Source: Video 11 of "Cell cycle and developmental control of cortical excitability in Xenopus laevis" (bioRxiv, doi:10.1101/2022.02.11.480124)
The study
The authors film filamentous actin (F-actin) at the cell cortex of Xenopus laevis oocytes, activated eggs and early embryos. They study cortical excitability, the ability of the cortex to generate travelling waves of protein activity, and measure it across the cell cycle, development and different cortical regions.

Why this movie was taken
It belongs to the part on the cleavage furrow of early embryos (about stage 5 in the text). The embryo was injected with Alexa 647-conjugated UtrCH protein, which labels F-actin; no drug treatment is mentioned. Both panels show the same field. Left: raw UtrCH fluorescence, brighter where there is more F-actin. Right: 30-second difference movie, which keeps only signal that increased over the previous 30 s; unchanging or decreasing signal is removed and appears black. Frames are confocal maximum-intensity projections (60x objective according to the methods). The clock is min:sec, from 00:00 to 12:20 over 149 frames, about 5 s apart. Scale bar 30 µm.

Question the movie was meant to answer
How does cortical F-actin behave over time inside and outside the cleavage furrow region, and how do the raw and difference views compare?

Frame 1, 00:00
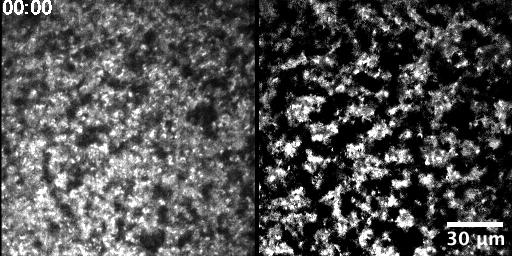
The cell cortex of an early Xenopus embryo, a thin actin-rich layer beneath the plasma membrane, is assembling F-actin in many separate patches, with no cleavage furrow yet recognisable. UtrCH binds filaments, so it reports the balance of actin assembly and loss. The raw view shows a dense, mottled network across the surface, while the difference view isolates islands roughly 5–15 µm wide that gained F-actin over the preceding 30 s. The black gaps between them still contain actin in the raw view; there it is steady or falling. Assembly is therefore out of step from place to place, as expected of an excitable cortex, although one frame cannot show whether the patches travel.

In other work on frog and echinoderm cells, active Rho amplifies itself through the activator Ect2 and drives actin assembly; F-actin then recruits the Rho inhibitor RGA-3/4, ending each pulse and leaving the cortex briefly refractory. During cytokinesis, signals from the spindle confine Rho activity to a band where actin and myosin II build the contractile furrow. The movie asks whether dynamic assembly persists inside that band, and how it compares with the cortex outside. At this point patches are spread over the whole field, with no band favoured.

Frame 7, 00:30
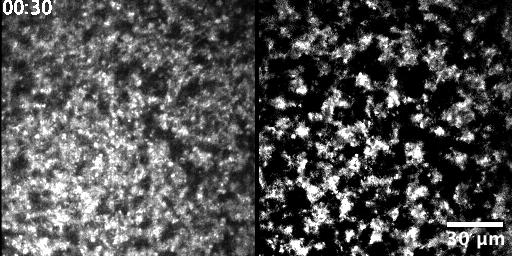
The cortex is turning its F-actin over within tens of seconds, with local assembly and loss trading places while the overall texture stays similar. An actin-poor hole about 15 µm wide persists through the first 20 s, then fills in; by 00:30 the difference view shows a gain patch where the hole had been. Meanwhile a new actin-poor strip opens nearby from about 00:10 and lengthens, and that area goes largely black in the difference view, as expected where filaments are being lost.

Most gain patches remain recognisable for 5–10 s, partly because successive 30 s comparisons overlap, but few match after 30 s. Some clusters enlarge at their edges and then break up, consistent with short-range spreading, although neighbouring sites firing in turn would look similar. Assembly followed by delayed, Rho-inhibiting feedback would probably produce this alternation; Rho itself is not imaged. There is still no furrow band.

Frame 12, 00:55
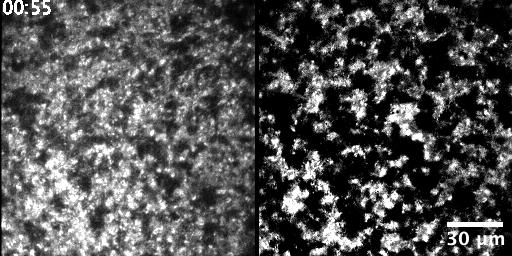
The cortex is rebuilding F-actin where it was recently sparse, while thinning elsewhere. The actin-poor strip seen at 00:30 refills: a faint gain patch appears at its upper end around 00:40, strengthens through 00:50, and by 00:55 extends as a short chain along the strip's former line. A second site, black in the difference view at 00:30, gains F-actin from about 00:45 and is among the strongest patches by 00:55. Meanwhile, a new actin-poor area opens near one edge of the field.

Switching from loss to gain within about 25 s fits local recovery followed by renewed assembly, probably as inhibition fades and Rho can reactivate. The refilling chain could be a short travelling front or neighbouring sites recovering in sequence; these frames do not separate the two.

Thin, oblique actin-poor streaks appear in the upper cortex, but gain patches remain scattered on all sides, so no furrow is recognisable yet.

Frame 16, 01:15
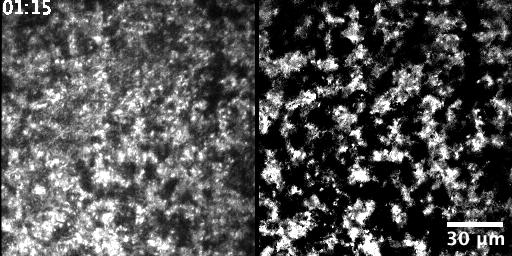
The cortex continues its local cycle of F-actin assembly and loss. One of the strongest gain patches at 00:55 develops a dark centre by 01:05, leaving a broken rim, and is reduced to fragments by 01:10. Assembly therefore stops first in the middle and lasts longest at the edge, as expected if actin-recruited inhibition builds up where the pulse began. The rim barely moves outward, however, so this is weak evidence for a travelling wave.

Nearby, a faint patch at 01:00 intensifies by 01:05 and broadens through 01:15, showing that neighbouring sites are at different phases. The actin-poor area near the field edge at 00:55 has regained filaments by 01:15, with new gain patches across it, again suggesting recovery within about 20 s.

A longer actin-poor strip opens in the upper cortex and is nearly black in the difference view, indicating no net gain there. Whether it relates to furrow formation is unclear: no actin-rich band has formed, and assembly remains scattered.

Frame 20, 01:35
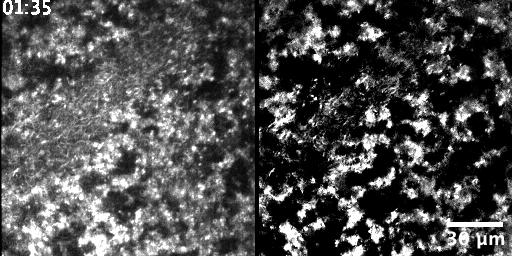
The cortex is beginning to separate into two zones, probably the first sign of a furrow region. From 01:20 an oblique band, very roughly 30 µm wide, loses its blotchy contrast, and by 01:35 it holds an even, intermediate level of F-actin with fine streaks running mostly along its length. The band is not brighter than its surroundings; what has changed is how the filaments are organised. Within much of it the difference view shows weak, finely streaked gain instead of compact patches, so filaments are still being added or shifted, but in smaller steps. Rho activity sustained by spindle signals, with myosin II aligning filaments, could explain this, though neither is imaged.

Outside the band, assembly and loss remain strongly patchy. Below it, F-actin gain forms arcs around actin-poor holes, and one short arc persists from 01:25 to 01:35 with little displacement. Above it, an actin-poor strip deepens while cortex beyond gains F-actin. No ingression is visible, so the furrow identity remains provisional.

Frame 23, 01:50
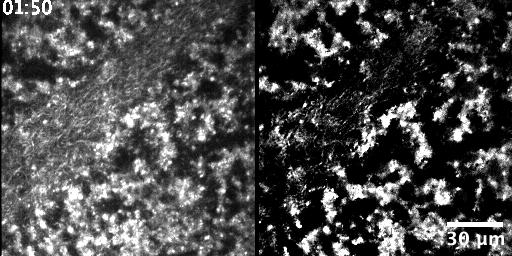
The cortex is sharpening into two zones. By 01:50 the oblique band runs across the field toward the upper edge with clearer, lengthwise streaks, and in the difference view it shows only faint, fine-grained gain. Filaments there are probably being aligned by tension or flow, with assembly more even than pulsed, making a furrow more likely. No ingression is visible, and the band is still not actin-enriched.

Just below the band, separate assembly patches join by 01:50 into an arch about 35 µm across, around an interior that is losing F-actin. Its two limbs move apart by a few micrometres each over 15 s, roughly 0.2–0.3 µm/s, the best evidence so far for a travelling front with inhibition behind it, although sequential firing of neighbours remains possible. The arch's crest reaches the band's margin but does not visibly continue into it. Farther below, the large actin-poor area seen at 01:35 is partly refilling with new gain patches, another turn of the local cycle.

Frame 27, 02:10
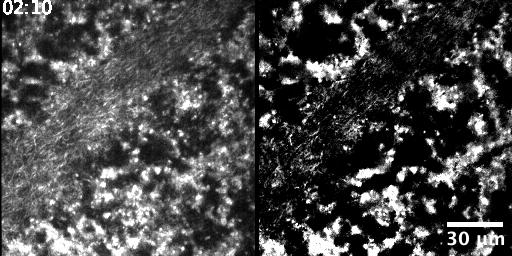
The two zones persist, with the patchy cortex cycling around a steadier band. The arch below the band burns out: its outer limb shifts only a few micrometres farther by 02:00 before thinning and breaking up, and by 02:10 only fragments gain F-actin. Two actin-poor hollows deepen inside its former outline. This fits a short-lived front overtaken by inhibition, but the short travel means a long-range wave is not shown.

Neighbouring cortex is in the opposite phase. Scattered patches consolidate into an oblique chain about 40 µm long by 02:10, partly refilling an actin-poor strip present at 01:50. Above the band, cortex that was gaining filaments at 01:50 becomes depleted, while assembly builds along the hollow's lower rim, beside the band.

Neither the depletion nor the strong assembly visibly crosses the band, whose lengthwise streaks retain an even actin level with faint, fine gain. Sustained Rho activity could override the pulses there, or aligned actin and myosin could damp them. No ingression is visible.

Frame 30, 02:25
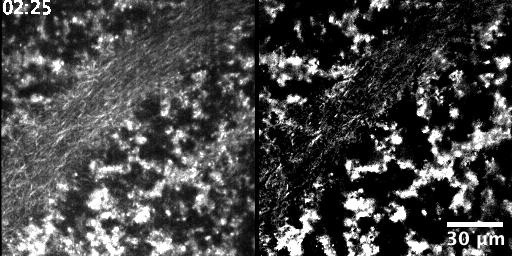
The band is becoming more cable-like. By 02:25 its actin forms longer, more distinct streaks along its length, and the difference view resolves these as thin gain lines instead of compact patches. Filaments are probably being bundled and aligned by myosin II, though bundles sliding sideways would also register as gain. Overall F-actin is little changed and no ingression is visible.

Below the band, separate assembly patches link into a branching network around actin-losing hollows. One front shifts roughly 3–6 µm toward the band over 15 s, and a new oblique limb appears below it around 02:20, leaving a non-assembling area between them. This pace matches the earlier arch and again suggests local spreading with inhibition behind, although the new limb could be independent firing. Closer to the band, a compact patch breaks up from 02:15, leaving smaller patches about 15 µm apart around a quiet centre.

Above the band, strong assembly along its margin weakens as nearby hollows partly refill. The two zones therefore keep their different dynamics.

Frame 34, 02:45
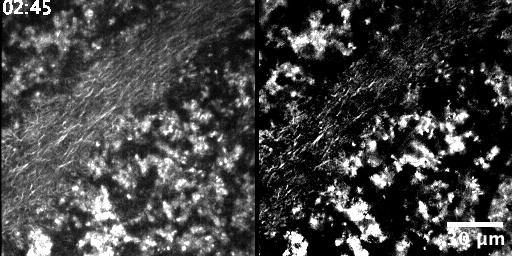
The band is becoming more visibly bundled while the cortex outside it keeps cycling. Actin streaks along the band are brighter and more distinct by 02:45, some about 10 µm long, and the difference view resolves more of them as separate lines. Some streaks stay recognisable for 10–15 s, so these are probably filament bundles being reinforced and aligned under myosin-driven tension. Part of the linear gain could still come from bundles moving sideways.

Below the band, the branching assembly network breaks apart. Its outer limb shifts roughly 5 µm toward the band by 02:40, thins, and is almost gone by 02:45, leaving a non-assembling area behind. Assembly meanwhile fills much of the hollow beside the band, again fitting short-range spread with trailing inhibition, or neighbours recovering in turn. Farther along that margin, actin thins into a dark strip.

Above the band, marginal patches fade while a cluster about 30 µm wide assembles farther away. None of these fronts visibly crosses the band, and no ingression is apparent.

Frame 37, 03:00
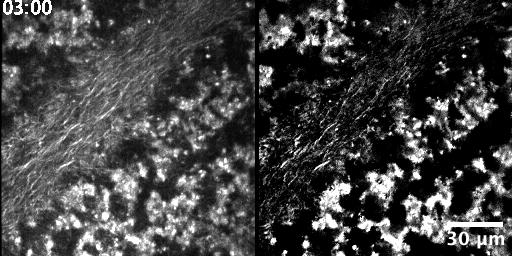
The cortex outside the band is shifting assembly from spent sites to neighbours, while the band keeps consolidating its bundles. Below the band, an outer patch fades as a site about 10 µm closer to the band strengthens, and by 02:55 a hollow without assembly opens behind it. Because the inner site was already weakly active, staggered firing is as likely as a moving front. Farther along, a compact cluster splits by 02:55, and its gain spreads into a loop toward the upper field edge. Behind it, an oblique actin-poor strip widens, better evidence for spread with trailing inhibition. Other patches link into arches around small quiet centres.

Above the band, marginal patches nearly vanish by 02:55, leaving depleted cortex, and the farther cluster persists but develops holes.

Within the band, lengthwise streaks grow brighter and thicker, and several remain recognisable throughout. They are probably bundles gaining filaments under myosin tension, although sideways movement could contribute. Compact pulses still stay outside, and no ingression is visible.

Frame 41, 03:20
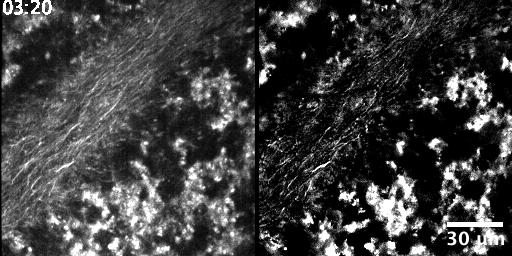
The cortex beside the band is going quiet, leaving the band flanked by actin-poor zones. Below it, the chain of assembly seen at 03:00 fades from about 03:10, and by 03:20 its area has merged with the older oblique strip; only two small patches remain there. Toward the upper field edge, the surviving loop continues gaining F-actin around a quiet centre. Above the band, the far cluster breaks up as the hollow beneath it widens. Actin-recruited inhibition could explain this. Cortical flow into the band is less favoured, because the movement that can be seen runs along it: since about 02:40 filaments at its two margins have begun to slide in opposite directions, at roughly 1–5 µm/min, while the central bundles barely move. Myosin-driven shear between the two sides is a likely cause, though myosin is not imaged.

Farther below, two assembly sites separated by a narrow gap extend facing limbs and fuse by 03:20 into a cluster about 25 µm across. Next to it, another patch dies out, while a ring's inner edge advances a few micrometres into its hollow. This fits fronts invading recovered cortex, although in-place reactivation could look similar.

Within the band, gain lines lengthen, some to roughly 20 µm, suggesting bundles are joining or aligning end to end. No ingression is visible.

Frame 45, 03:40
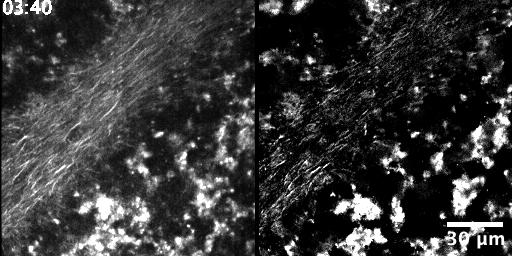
The band now stands out from its flanks, mainly because the neighbouring cortex has lost F-actin. Below it, the surviving loop toward the upper field edge breaks up from 03:30 and is almost gone by 03:40, extending the quiet flank. Above it, most far assembly has gone, although small new patches reappear in the previously depleted hollow, so that cortex can still re-fire.

Farther below, the ring's inner edge crosses roughly 5–8 µm into its hollow, merging into a compact patch about 20 µm long while its old outer side goes dark. This strengthens the case for a front invading recovered cortex with inhibition behind it. The nearby fused cluster instead splits by 03:30, and one half shrinks to a narrow strip.

Within the band, the bright central bundles hold their positions while gain stays fine and linear, so they are probably maintained by continual low-level assembly under tension. The margins do not hold still: filaments along the upper one slide toward the upper field edge at about 4 µm/min and those along the lower one slide the opposite way at about 2–6 µm/min. The band is therefore a shear zone, and shear of this kind could help turn marginal filaments into line with it. A small lens-shaped gap opens between bundles, perhaps where they are drawn apart. No ingression is visible.

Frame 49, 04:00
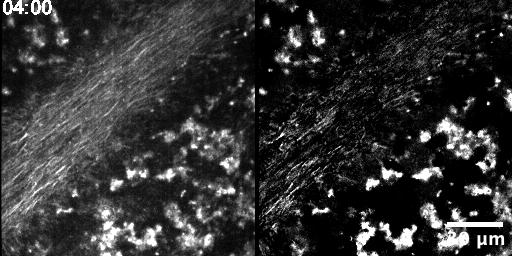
The band's bundles are drawing into straighter, closer alignment while the surrounding cortex keeps re-firing. The lens-shaped gap closes by 04:00, and the loose actin along the band's upper margin thins, so the band looks slightly narrower there. Myosin-driven tension probably packs the bundles together, but loss of marginal filaments would also narrow the band. Gain inside stays fine and linear, and no ingression is visible.

Below the band, the large bright cluster and narrow strip nearest the lower field edge shut down, and the 20 µm patch breaks apart from 03:50. Two nearby patches shift assembly to their outer sides, one by roughly 8 µm away from the band, while their old positions go dark. This fits fronts with trailing inhibition; travel is therefore not always toward the band. Another site appears at 03:45, strengthens and links with an existing cluster by 04:00.

Above the band, patches within the depleted hollow intensify from 03:50, confirming that this cortex remains excitable beside the furrow.

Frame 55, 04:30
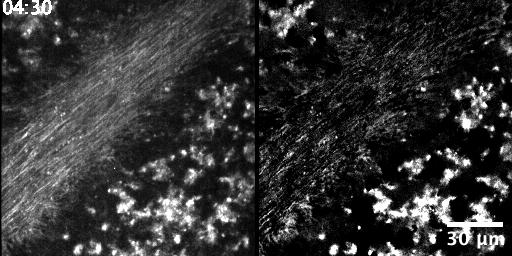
The furrow band is gaining finer actin along its edges while the two edges slide past each other and the outer cortex keeps pulsing. From about 04:10, a fringe of thin filaments grows along the band's lower margin, many at an angle to the main bundles, and wispy gain marks it in the difference view. Faint, fine gain also extends past the upper margin. The lower margin and its fringe move away from the upper field edge at up to about 8 µm/min, the upper margin moves the other way more slowly, and the centre hardly moves. New assembly could build the fringe; the sliding could then swing or comb its filaments toward the band's axis, and part of the gain there may be movement. The slight narrowing noted at 04:00 is not a continuing trend. Inside the band, gain lines become shorter and less distinct, though alignment persists; no ingression is visible.

Farther below, one compact patch intensifies until about 04:20, then branches outward to roughly 30 µm by 04:30 as its centre becomes patchy. This is good evidence for outward spread with inhibition following, although branching could include neighbours igniting. Nearby, a large cluster loses its outer half, then splits, leaving a quiet hollow about 20 µm wide. Above the band, patches merge and then fade, with assembly remaining toward the field edge.

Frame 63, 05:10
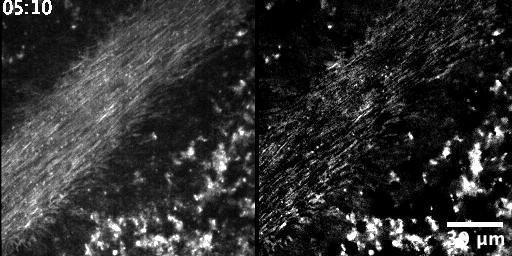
The furrow band is shearing along its length while excitable assembly retreats from its sides. Between 04:35 and 05:10 the opposed sliding is the fastest so far: filaments along most of the upper margin run toward the upper field edge at about 7–8 µm/min, and along most of the lower margin and its quiet flank they run the other way at 5–10 µm/min, with much of the central band nearly still. Opposite movement around a stationary centre is not drift of the whole field. In the C. elegans embryo, some early divisions show counter-rotating actomyosin flows of this kind parallel to the furrow (PMC7394549); here twisting of the two sides by an outside constraint is also possible. The curved filaments splayed along the lower margin lean toward the band's axis, as sliding would bend them. Gain lines within the band sharpen again from about 04:55, and one central bundle brightens by 05:05. No ingression is visible.

Below the band, separate patches link by 04:45 into a chain roughly 50 µm long. Its inner part then fragments, and by 05:05 assembly is concentrated in an oblique strip farther from the band. The branched cluster from 04:30 contracts, then stops gaining as sites toward the lower field edge strengthen. This is relay or spread away from the band. Above it, the last large cluster fades by 05:05, leaving both flanks largely quiet.

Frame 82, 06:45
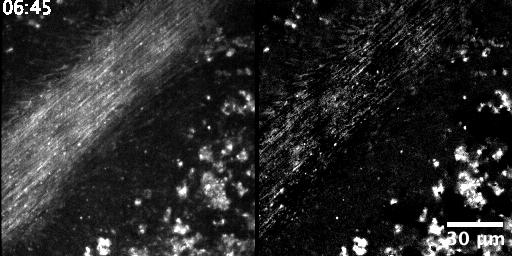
The furrow band is compacting into a denser, better-aligned actin array, and quiet cortex now separates it from the excitable zone below. Between 05:10 and 06:45 the splayed fringe on its lower margin largely disappears, leaving a sharper edge; mid-band the array brightens and narrows from roughly 49 to 39 µm, with less narrowing toward the upper field edge. A stray bundle visible beside that margin around 06:00–06:15 is gone by 06:45. Myosin-driven packing probably contributes, though filament loss at the margin would also narrow it. The quiet flank, which was still sliding along the lower margin until about 06:00, then comes nearly to rest, while filaments inside the lower margin keep moving away from the upper field edge. No ingression is visible.

Gain inside the band is not uniform. A soft patch of fine gain, roughly 20–30 µm wide, crosses mid-band around 05:25–05:40, and another forms farther along its lower half by 06:15. These look like weaker assembly pulses within the furrow, although bundle movement can add to them.

Farther below, assembly forms a ring roughly 15 µm across by 05:40, concentrates into a patch on one side by 06:00, then vanishes by 06:30. An adjacent cluster re-forms about 10 µm away and persists, consistent with spread or relay and trailing inhibition. Above the band, small patches return from 06:00, so that outer cortex was probably refractory rather than permanently silenced.

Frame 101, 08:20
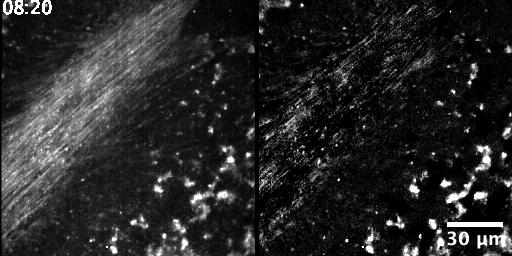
The furrow band stays a dense, aligned actin array, but its lower side is being remodelled near the upper field edge. From about 07:15 a sharply bounded actin-poor wedge opens there and persists, so the band ends abruptly beside it. Bundles in the part of the band next to the wedge slide away from it at roughly 5–7 µm/min, so actin is probably being pulled out of this place along the band. Local filament loss could add to this, and early ingression carrying the surface out of the imaged depth would look similar, so the wedge is not proof of furrowing. Just below it, aligned filaments fan out from the band by 08:20, with fine linear gain, so the sharp margin noted at 06:45 has loosened again. Elsewhere in the band, soft patches of fine gain brighten and fade at changing places, well below the strength of the outer pulses.

In the outer cortex below, the large cluster breaks up by 07:00 and assembly reappears in shifting short chains. By 08:05 patches partly surround a quiet hollow about 15 µm wide, and by 08:20 assembly forms an oblique chain nearly 40 µm long. This fits continued relay or spread with trailing inhibition. The large pulses remain outside the quiet corridor beside the band, supporting lasting suppression near the furrow.

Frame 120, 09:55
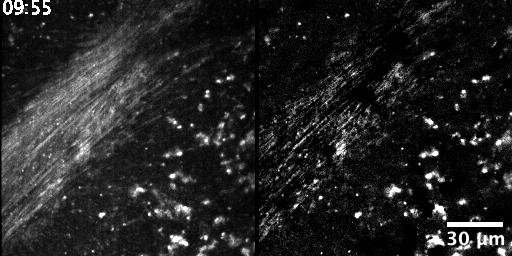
The furrow band is loosening and splitting near the upper field edge, where its dense actin array retreats. The wedge's margin advances along the band from 08:35 to 09:10. By 09:55 a sparse, dark cleft separates the main bundles from a splayed lower limb, while fine filaments partly refill the former wedge. Bundles nearby now slide away from that edge at about 9–18 µm/min, faster than before, so pulling or tearing under tension is likely; folding of the cortex out of the imaged depth remains possible, and ingression is unproven.

F-actin gain inside the band travels as a relay. It concentrates beside the wedge at 08:35–08:55, about 20 µm farther down the band at 09:00–09:20, and about 30 µm farther again, in a small cluster at the lower margin, by 09:35–09:55. Each site stays put for about 20 s, and the sequence covers some 55 µm in under a minute, several times faster than the bundles move. Sliding alone therefore does not explain it; a weak assembly wave within the furrow is the better reading, with local compaction contributing.

In the outer cortex, the oblique chain breaks up, and another forms about 10 µm closer to the band by 08:50, then dies out. A strong patch at 09:25 broadens to nearly 20 µm by 09:40, then gives way to separate patches around a quiet centre, again fitting spread with trailing inhibition.

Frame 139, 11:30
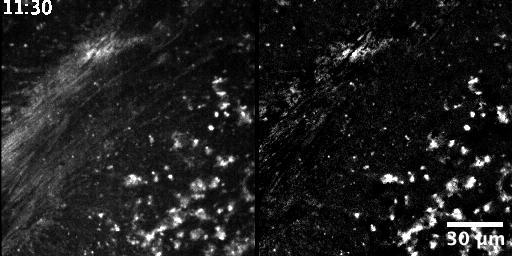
The furrow band is losing much of its dense actin array in a front that sweeps along it, away from the upper field edge. The thinning passes mid-band at about 10:20–10:35 and reaches the far part of the band around 10:45–11:10, and at most places the lower side goes before the upper, leaving sparse, aligned streaks by 11:30. Ahead of and within this front, bundles slide along the band away from the upper edge at roughly 10–25 µm/min, the fastest movement so far. The array is therefore probably being drawn out or torn along its length as well as disassembled; the surface folding out of the imaged depth could look similar. Bright outer patches argue against bleaching alone. Gain retreats to the upper margin, then concentrates by 11:15–11:30 in a streak nearly 30 µm long toward the upper field edge. The cleft seen at 09:55 is already indistinct by 10:10, so it was not a stable fold.

The outer cortex keeps cycling. An arch about 20 µm wide at 10:40 shifts up to 10 µm by 11:00, leaving a quiet hollow, while patches elsewhere link into an oblique chain by 11:15, then begin to separate. Large pulses do not enter the thinned band, so dense actin alone probably is not what excludes them; lingering suppression is possible.

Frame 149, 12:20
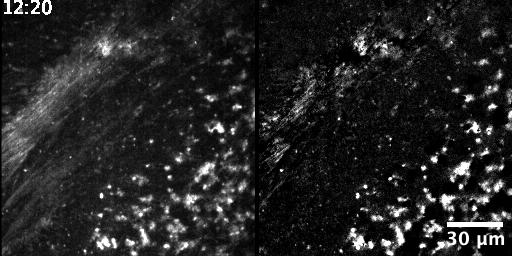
The furrow band is concentrating assembly into its surviving upper half while the lower half stays sparse. From 11:40 fine linear gain returns along that half, ending at a sharp lower edge by 12:05, and the array there is now about 20 µm wide. The band is therefore being narrowed and maintained, which qualifies the 11:30 impression of general disassembly. By 12:20 the streak near the upper field edge has become a compact cluster with a loss zone beside it, so the actin has probably shifted a few micrometres as well as grown. Ingression remains unproven.

In the outer cortex, the oblique chain breaks up by 11:45. Assembly then builds an arch over 20 µm wide around a quiet hollow by 11:55–12:10, and by 12:20 new patches partly refill it. A nearby compact patch opens into a small ring, again fitting delayed inhibition.

Throughout the movie, raw signal best shows the band's persistent bundles, while the difference view isolates the outer cortex's short-lived pulses. By removing the steady bundles it also uncovers weaker patches of gain inside the band, at less than half the outer strength, that the raw view hides. Assembly dynamics therefore persist in the furrow in damped form, and it is the large pulses that stop short of it.

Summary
The embryo's cortex builds and dismantles F-actin in local pulses, then organises part of itself into a furrow band. At 00:00 assembly is patchy everywhere. Individual sites swing from gain to loss in about 35 s and recur about every 70 s, and some form arches or rings around quiet centres (01:50). This fits assembly followed by delayed inhibition; in other work Rho, Ect2 and RGA-3/4 provide that loop (PMC9206115), but none is imaged here. From 01:20–01:35 an oblique band loses its patches and gains fine, lengthwise streaks. By 03:20 these are distinct bundles, and by 05:10 a dense, aligned array brighter than the quiet cortex beside it, probably packed by myosin-driven tension. From about 02:40 the band's two margins slide along it in opposite directions around a nearly still centre, fastest near 04:35–05:10. Pulsing continues farther out, mainly below the band. From about 07:15 a wedge opens at one end and bundles slide away from it; thinning then sweeps along the band (about 09:45–11:10), leaving a narrower upper array at 12:20. Ingression is never proven, because filament loss and surface folding out of the imaged depth look alike.

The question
The movie answers this clearly for the contrast between regions, and partly for wave behaviour and mechanism. Outside the band, F-actin assembles in strong, compact, short-lived patches that sometimes spread several micrometres; sequential firing of neighbours could explain some of this. Inside, F-actin persists as aligned bundles, with fine, linear gain that waxes and wanes in soft patches at less than half the outer strength (05:25–05:40, 06:15), and one sequence relays about 55 µm along the band in under a minute (08:35–09:40). Gain in the band recurs only weakly, at roughly 105–120 s against about 80 s outside in the same minutes. The authors' own analysis reports furrow waves of similar period but lower assembly rate. Raw signal shows the persistent bundles; the difference view removes most of them, isolating outer pulses and uncovering the weaker furrow dynamics, although bundle movement also registers as gain. Frames 01:50, 03:20 and 05:10 show the regional contrast best; 00:00 is the patchy starting state.

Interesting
1. Strong pulses disappear from the band before it becomes actin-enriched (01:35–01:50), and weaker ones continue. Furrow signals may damp the cortex's dynamics before filaments accumulate; in other frog embryos RGA-3/4 is high relative to F-actin at the equator, and extra RGA-3/4 lowers wave amplitude in starfish oocytes (PMC9206115). Confidence: high for the order, low for the cause. Test: film active Rho and RGA-3/4 with UtrCH.

2. The band's margins slide in opposite directions at about 2–10 µm/min (02:40–06:00), before the wedge opens. It may be a chiral, myosin-driven flow like the counter-rotating flows of some C. elegans divisions (PMC7394549), or twisting of the two sides by outside constraint. Confidence: high for the sliding, low for the cause. Test: map flow around many furrows of known orientation, with and without myosin inhibition.

3. A quiet corridor separates the band from the lower pulsing cortex by 05:10, and large pulses stay out even after the lower band thins (12:20). Farther out, patches shrink and their recurrence lengthens from about 70 s to roughly 120 s. Excitability may weaken as the cell cycle advances. Confidence: high for the corridor, moderate for the slowing, low for mechanism; bleaching or focus could contribute. Test: measure patch size and period alongside a Cdk1 reporter, at constant focus.

